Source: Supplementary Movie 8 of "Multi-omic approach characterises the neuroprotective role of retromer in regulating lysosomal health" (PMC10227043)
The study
The authors delete VPS35, a core component of the Retromer protein-sorting complex, in human H4 neuroglioma cells, and use proteomics, RNA sequencing and microscopy to ask what this does to lysosomes and related compartments.

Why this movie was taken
It is part of the live imaging of autolysosomes, with wild-type cells filmed for comparison in other movies. A VPS35 knockout H4 cell was co-transfected with LAMP1-GFP (marks lysosomal and late endosomal membranes) and mCherry-LC3 (marks autophagic compartments). Only the GFP channel is shown here, in green; mCherry is in a separate movie. Single panel, whole-cell view, spinning disk confocal at 37 °C. The printed clock runs from 0:00:00 to 0:05:01, read as about 5 min.1 s apart (worked out, not stated). Scale bar 5 µm. Live imaging used either amino acid- and serum-free medium or full medium; which one applies here is not stated.

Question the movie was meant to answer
What do LAMP1-GFP compartments look like in a cell without VPS35, and does their shape, size or position change over about 5 min?

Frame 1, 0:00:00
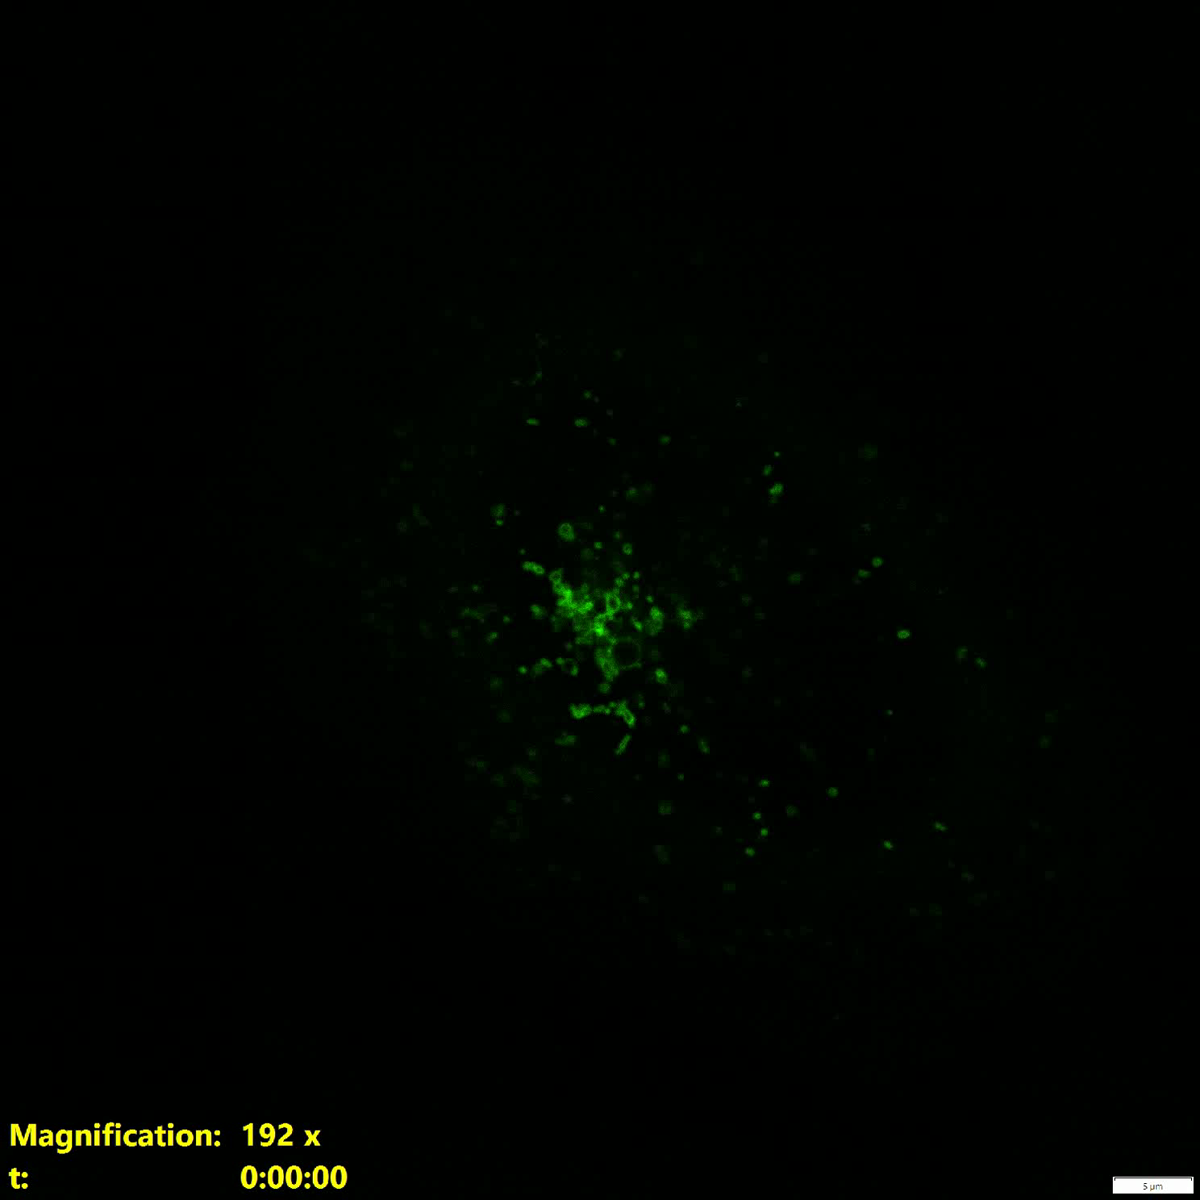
This VPS35 knockout H4 cell keeps most of its lysosomes and late endosomes gathered in one crowded cluster, probably around the microtubule-organising centre, with smaller ones scattered far into the cytoplasm. LAMP1 is a heavily glycosylated protein of the limiting membrane, so LAMP1-GFP outlines a compartment and leaves its lumen dark. Here it draws rings of very different sizes: one vacuole near 2 µm across at the edge of the cluster, several smaller rings, and many puncta too small to show a lumen. Just outside the cluster, LAMP1 membrane also forms elongated bodies and a chain several micrometres long, which could be a tubulated lysosome or separate lysosomes lined up.

Normally, Retromer on endosomes sorts cargo away from degradation, toward the Golgi or plasma membrane. Lysosomes ride microtubules, driven inward by dynein and outward by kinesins, fuse with autophagosomes to make autolysosomes, and later re-form by tubulation and fission. Without VPS35, missorted cargo could upset this balance; the movie tests whether LAMP1 compartments change shape, size or position over five minutes. A single frame cannot show that the large vacuole results from Retromer loss, since LAMP1 overexpression or nutrient state could contribute, and without LC3 autolysosomes cannot be told from other lysosomes.

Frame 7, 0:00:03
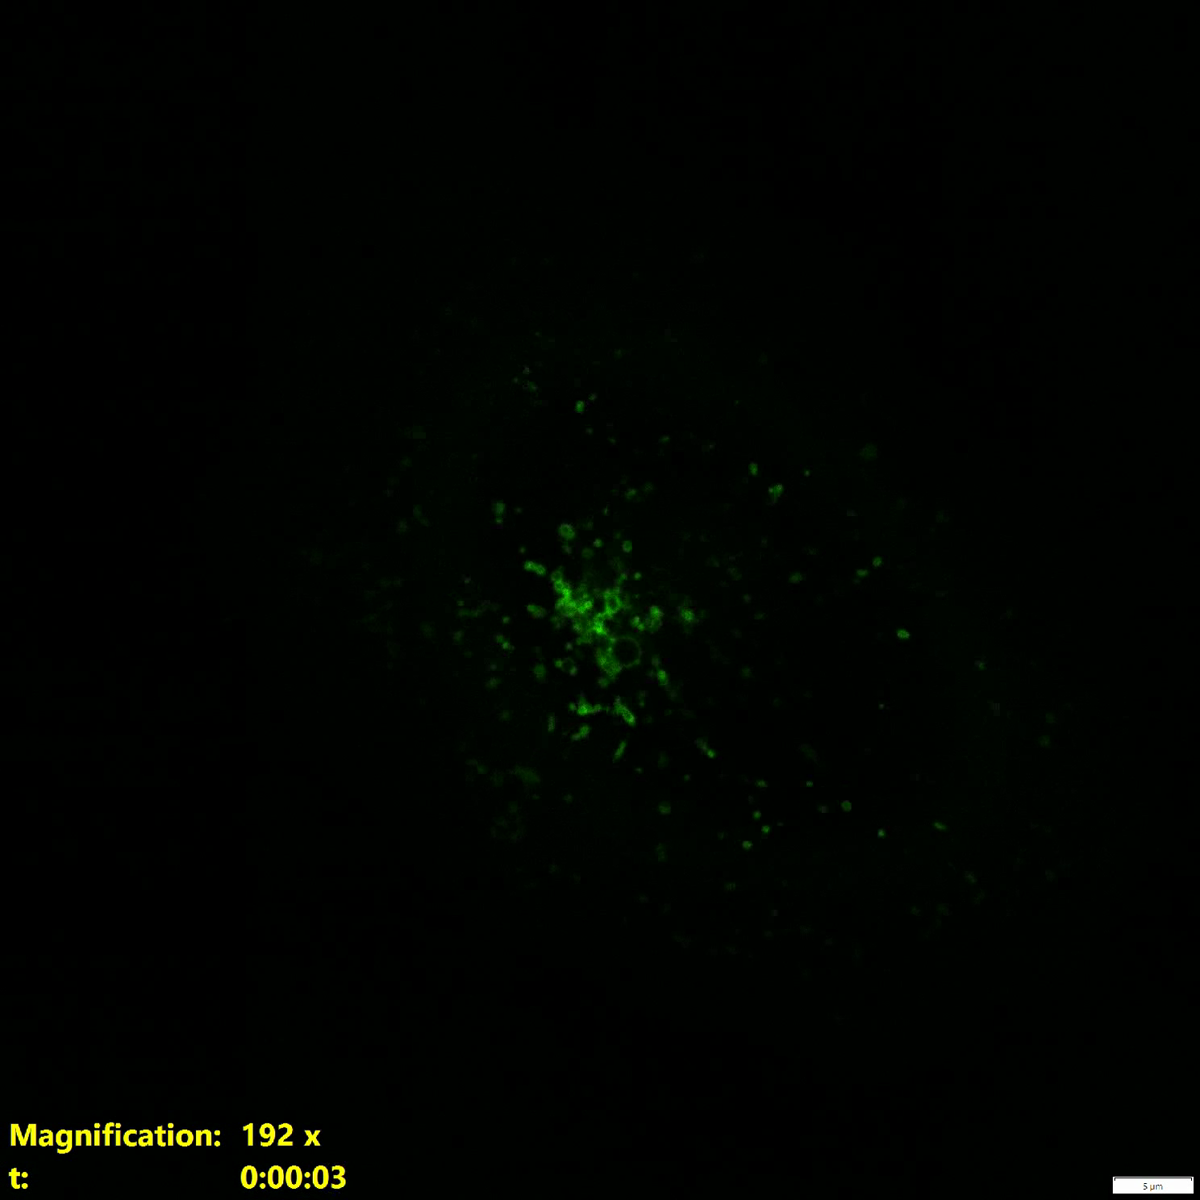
The lysosomes are sorting into two mobility classes: those in the cluster hold their places, while many outside it are carried along short tracks. The cluster keeps its outline and the large vacuole stays put over 3 s, perhaps through crowding, tethering or low net motor force. In the periphery, one small LAMP1 compartment moves about 1 µm away from the cluster, mostly late in the interval, while another moves a little under 1 µm toward it and then pauses. That stop-and-go, two-way travel, at a few tenths of a micrometre per second, fits kinesin and dynein pulling on microtubules, so loss of VPS35 has not abolished transport here.

Below the cluster, the chain loses its even bead-like look: its two end bodies remain, but the link between them is fainter. Separate lysosomes shifting apart, a tubule thinning or movement out of focus could each explain this, so fission is not established.

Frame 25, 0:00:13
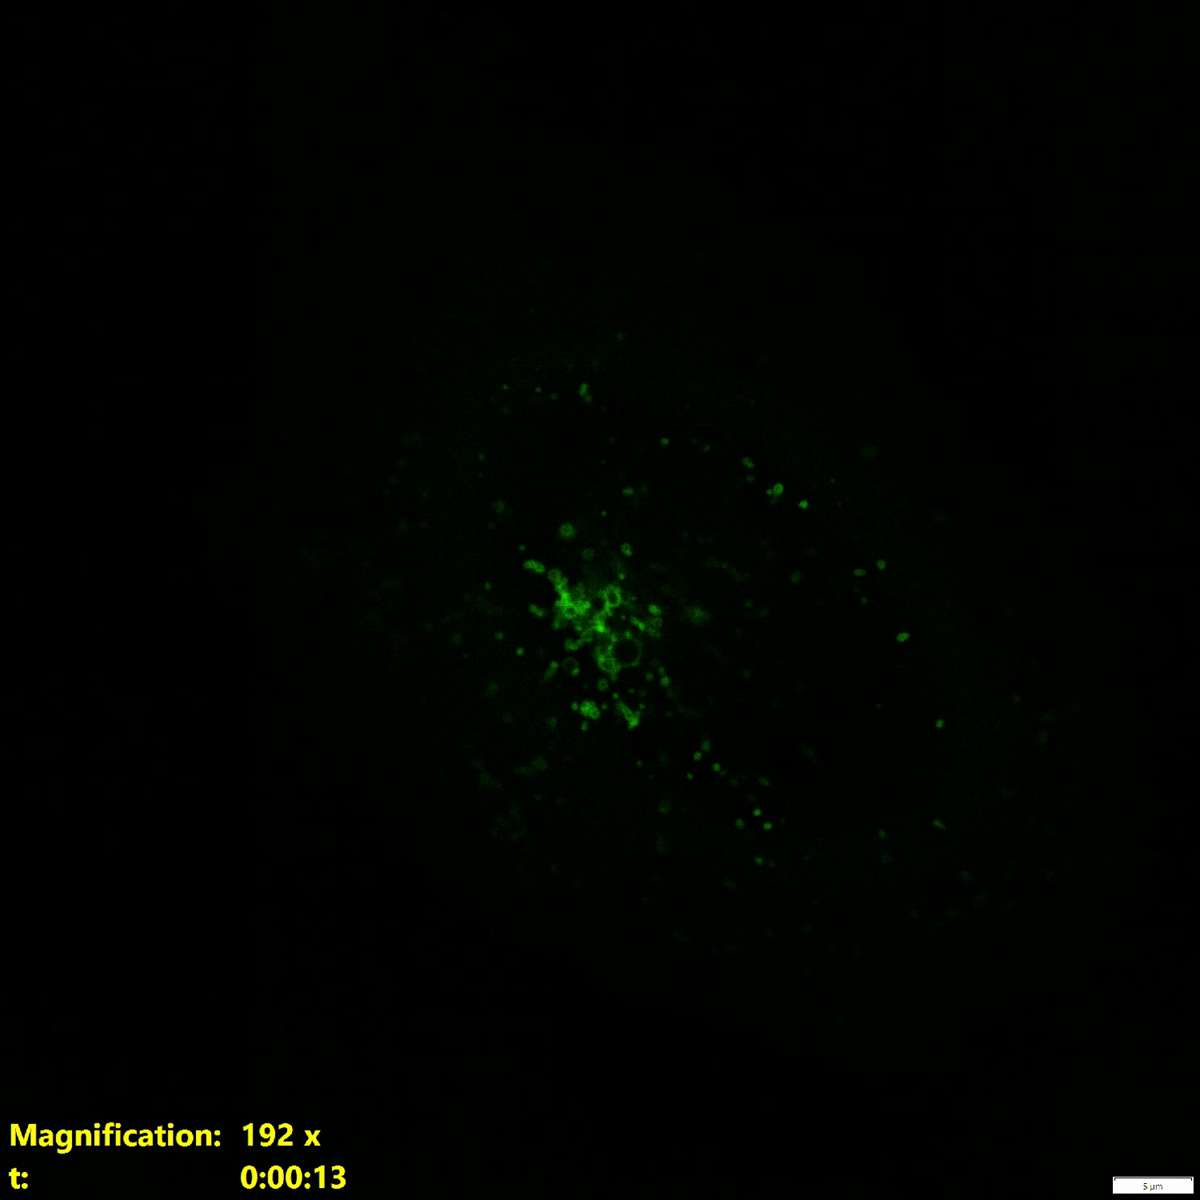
Small lysosomes are gathering onto the cluster's lower flank, while the cluster itself, including the vacuole near 2 µm, stays in place. Below it, the faint link in the chain is lost within the first few seconds and its end bodies stay apart. Meanwhile a rod-shaped LAMP1 body beneath them travels roughly 1.5 µm inward, mostly between 5 and 8 s, and stops against one end body to make a V. Other bodies draw together at the opposite end into a compact clump. Dynein probably drives this short, roughly 0.5 µm/s inward run.

This favours separate lysosomes lined up over one stable tubule, although fission of a thin connection remains possible. The V and the clump show contact or tethering at most; fusion would require mixed membrane or contents, which LAMP1-GFP alone cannot show. Farther out, an elongated LAMP1 body gives way to separate puncta strung in a line, either splitting or, more simply, neighbouring lysosomes spacing out along a shared microtubule.

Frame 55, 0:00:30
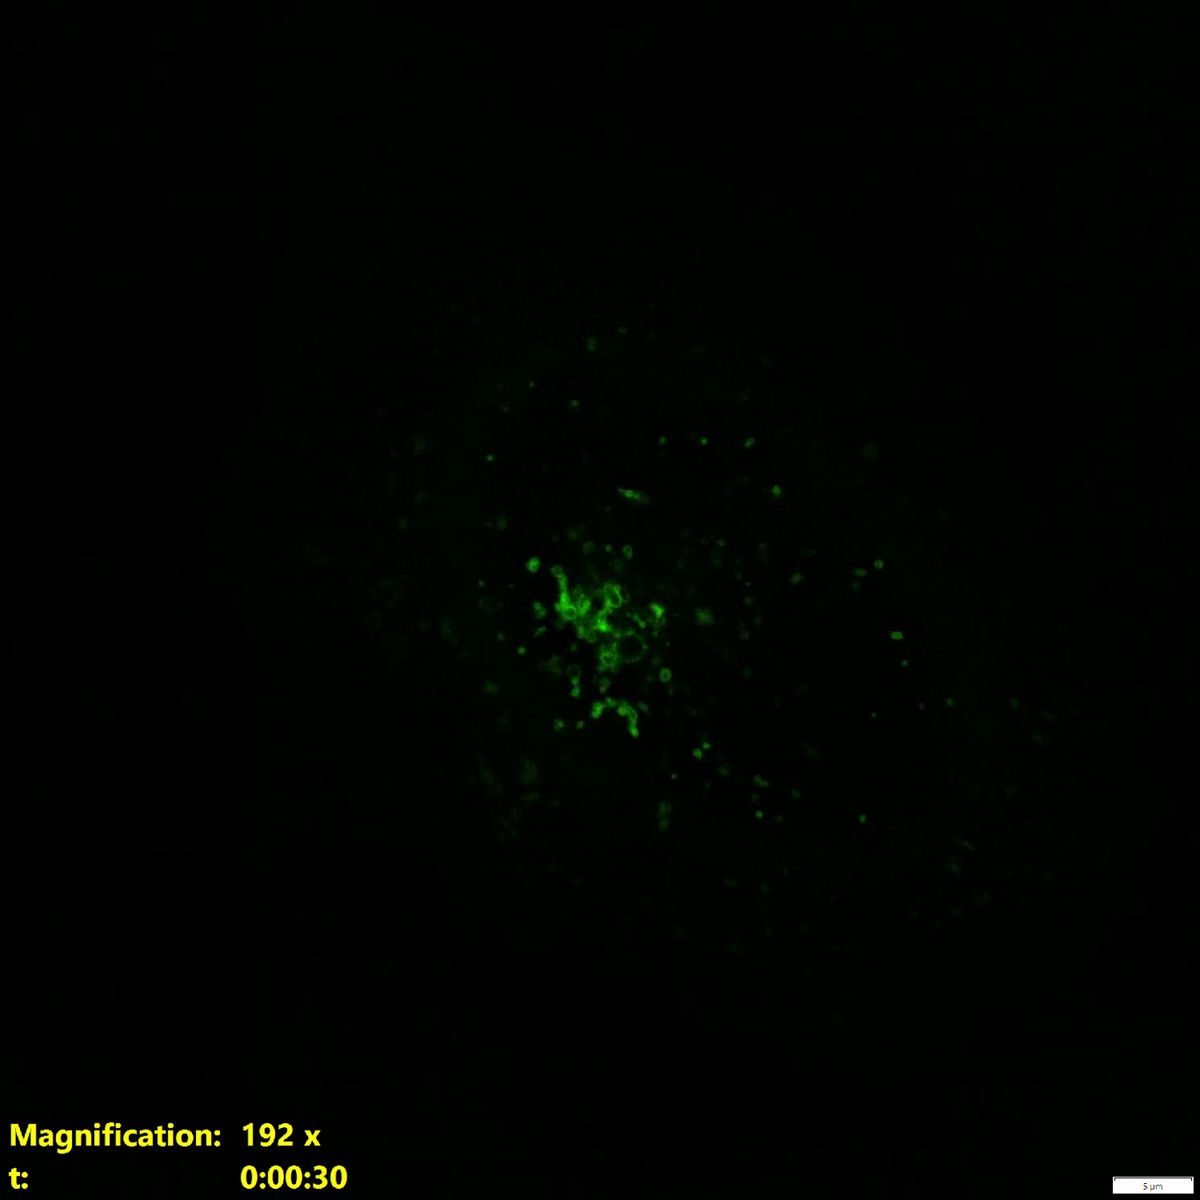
Lysosomes on the cluster's lower flank are regrouping into a chain, while the cluster core and the vacuole near 2 µm stay within about half a micrometre of where they were. The clump loosens and extends toward the V-shaped group, and the gap closes mostly after 24 s, leaving a beaded arch about 4 µm long. Because this contact is lost and regained within half a minute, the arch is more likely separate lysosomes tethering and sliding on microtubules than one stable tubule; brief fusion and fission remain possible, since LAMP1-GFP cannot show shared lumens.

At the opposite flank, a small ringed lysosome sits at the tip of a finger of LAMP1 membrane that straightens and narrows by about 20 s to roughly 2 µm long. Its elongated neighbour becomes compact by about 24 s and then shows a dark lumen, either two lysosomes packing together or one turning end-on. Farther out, a small compartment lingers, then appears stretched to about 2 µm in the last 3 s. Motor pulling could draw out its membrane, but movement during exposure could also smear it, so tubulation is unproven.

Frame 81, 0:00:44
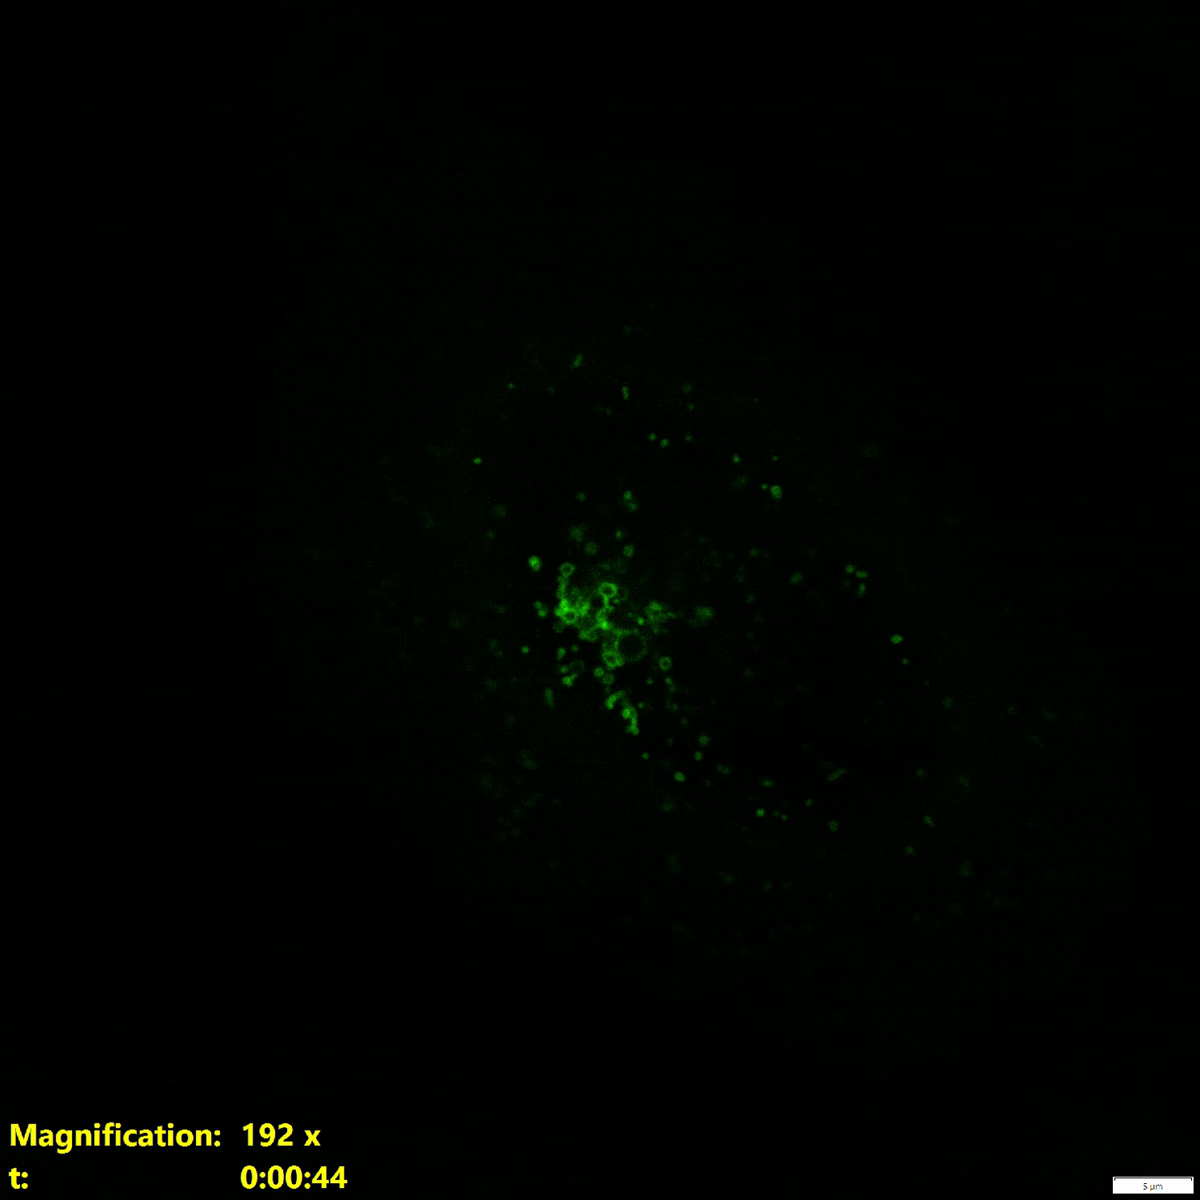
The lower-flank lysosome chain is remodelling again while the cluster core and the vacuole near 2 µm stay put. The arch's outer limb draws in mostly between 32 and 35 s, packs into a compact body, and then leaves a short hook beside the surviving limb. This speed fits motor pulling or release of a tether among linked lysosomes; a tubule recoiling could look the same.

At the opposite flank, the finger keeps its form: a ring nearly 1 µm across with a dark lumen, held on a narrower stalk of LAMP1 membrane. Its tip is therefore a vesicular lysosome, and the stalk could be a tubule or small lysosomes in a row. A ring in the core also becomes rounder, perhaps by relaxing or by turning.

Farther out, the stretched compartment is still elongated at 32 s, so motion smear alone is less likely. It then becomes compact, and two close puncta lie nearby at the end, consistent with fission or with two aligned lysosomes separating.

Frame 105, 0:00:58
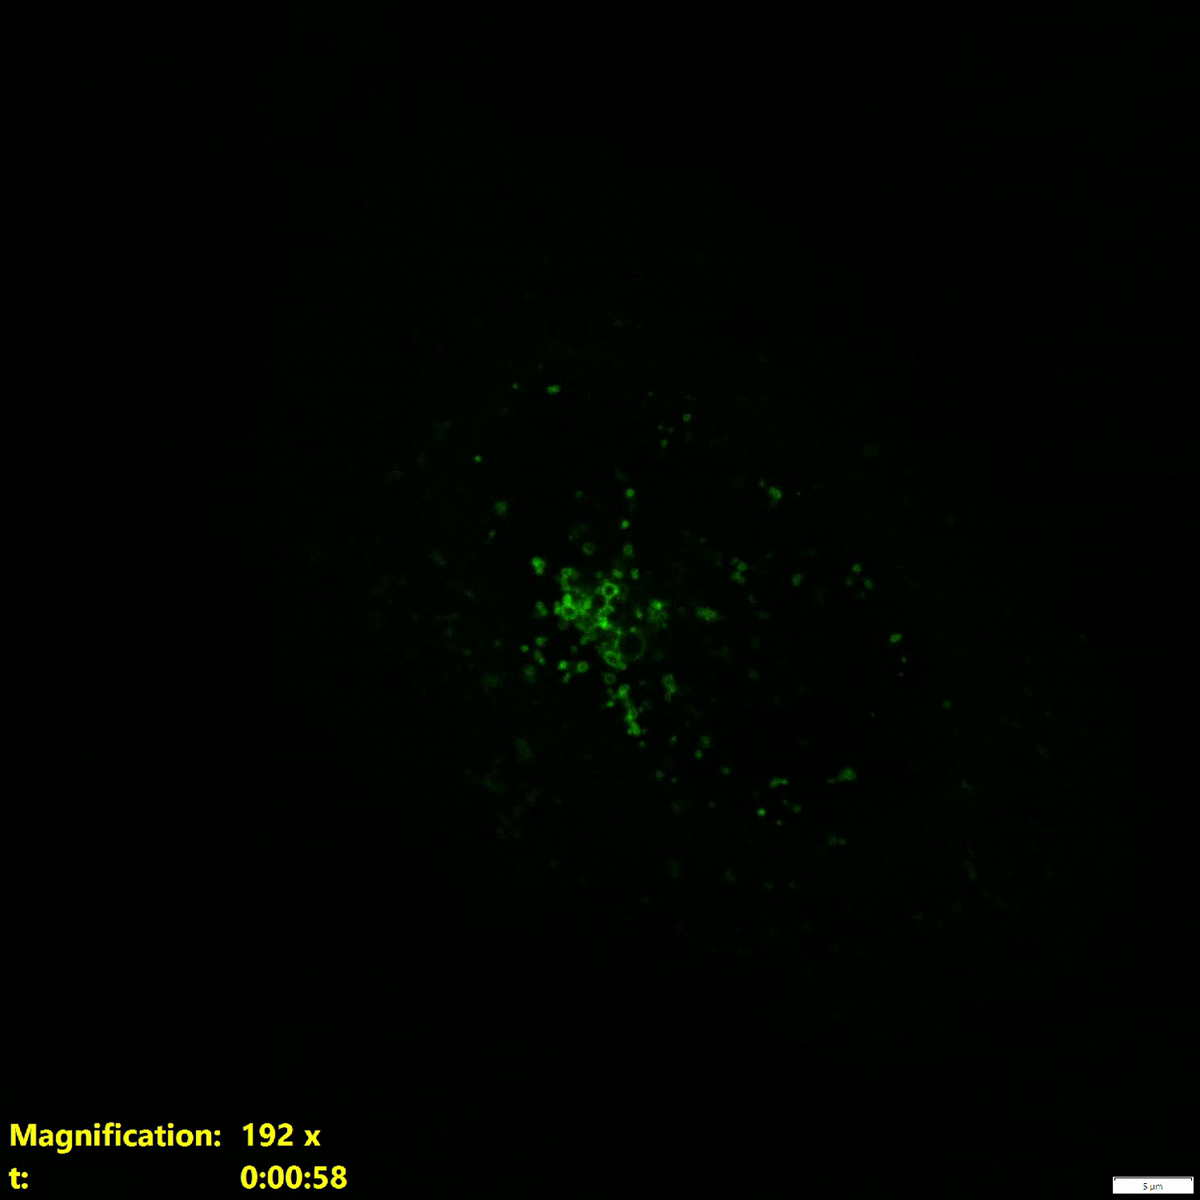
Nearly a minute in, the VPS35-null lysosome cluster keeps its core and its round vacuole near 2 µm, while structures at its margins bend and regroup. The finger persists: by about 51 s its terminal ring leans to one side and the stalk curves after it, and by 58 s they form a beaded hook still rooted at the cluster edge. Ring and stalk moving together for this long fits a ringed lysosome carrying a tubule, although a tightly tethered file of small lysosomes is not excluded.

On the lower flank, the hook there folds in against the surviving limb by about 53 s, leaving a straighter beaded chain roughly 2.5 µm long, another rearrangement of loosely tethered neighbours. Beside it, a small ringed lysosome creeps about 1.4 µm away from the cluster and ends as an elongated body with no clear single lumen. It probably docked with a punctum that lay in its path; fusion is unproven. At roughly 0.1 µm/s, this net drift suggests intermittent or opposed motor pulling.

Far out, an irregular LAMP1 body becomes a bulb with a narrow tail from about 54 s, nearly 2 µm in all, probably a tubule drawn out by motors.

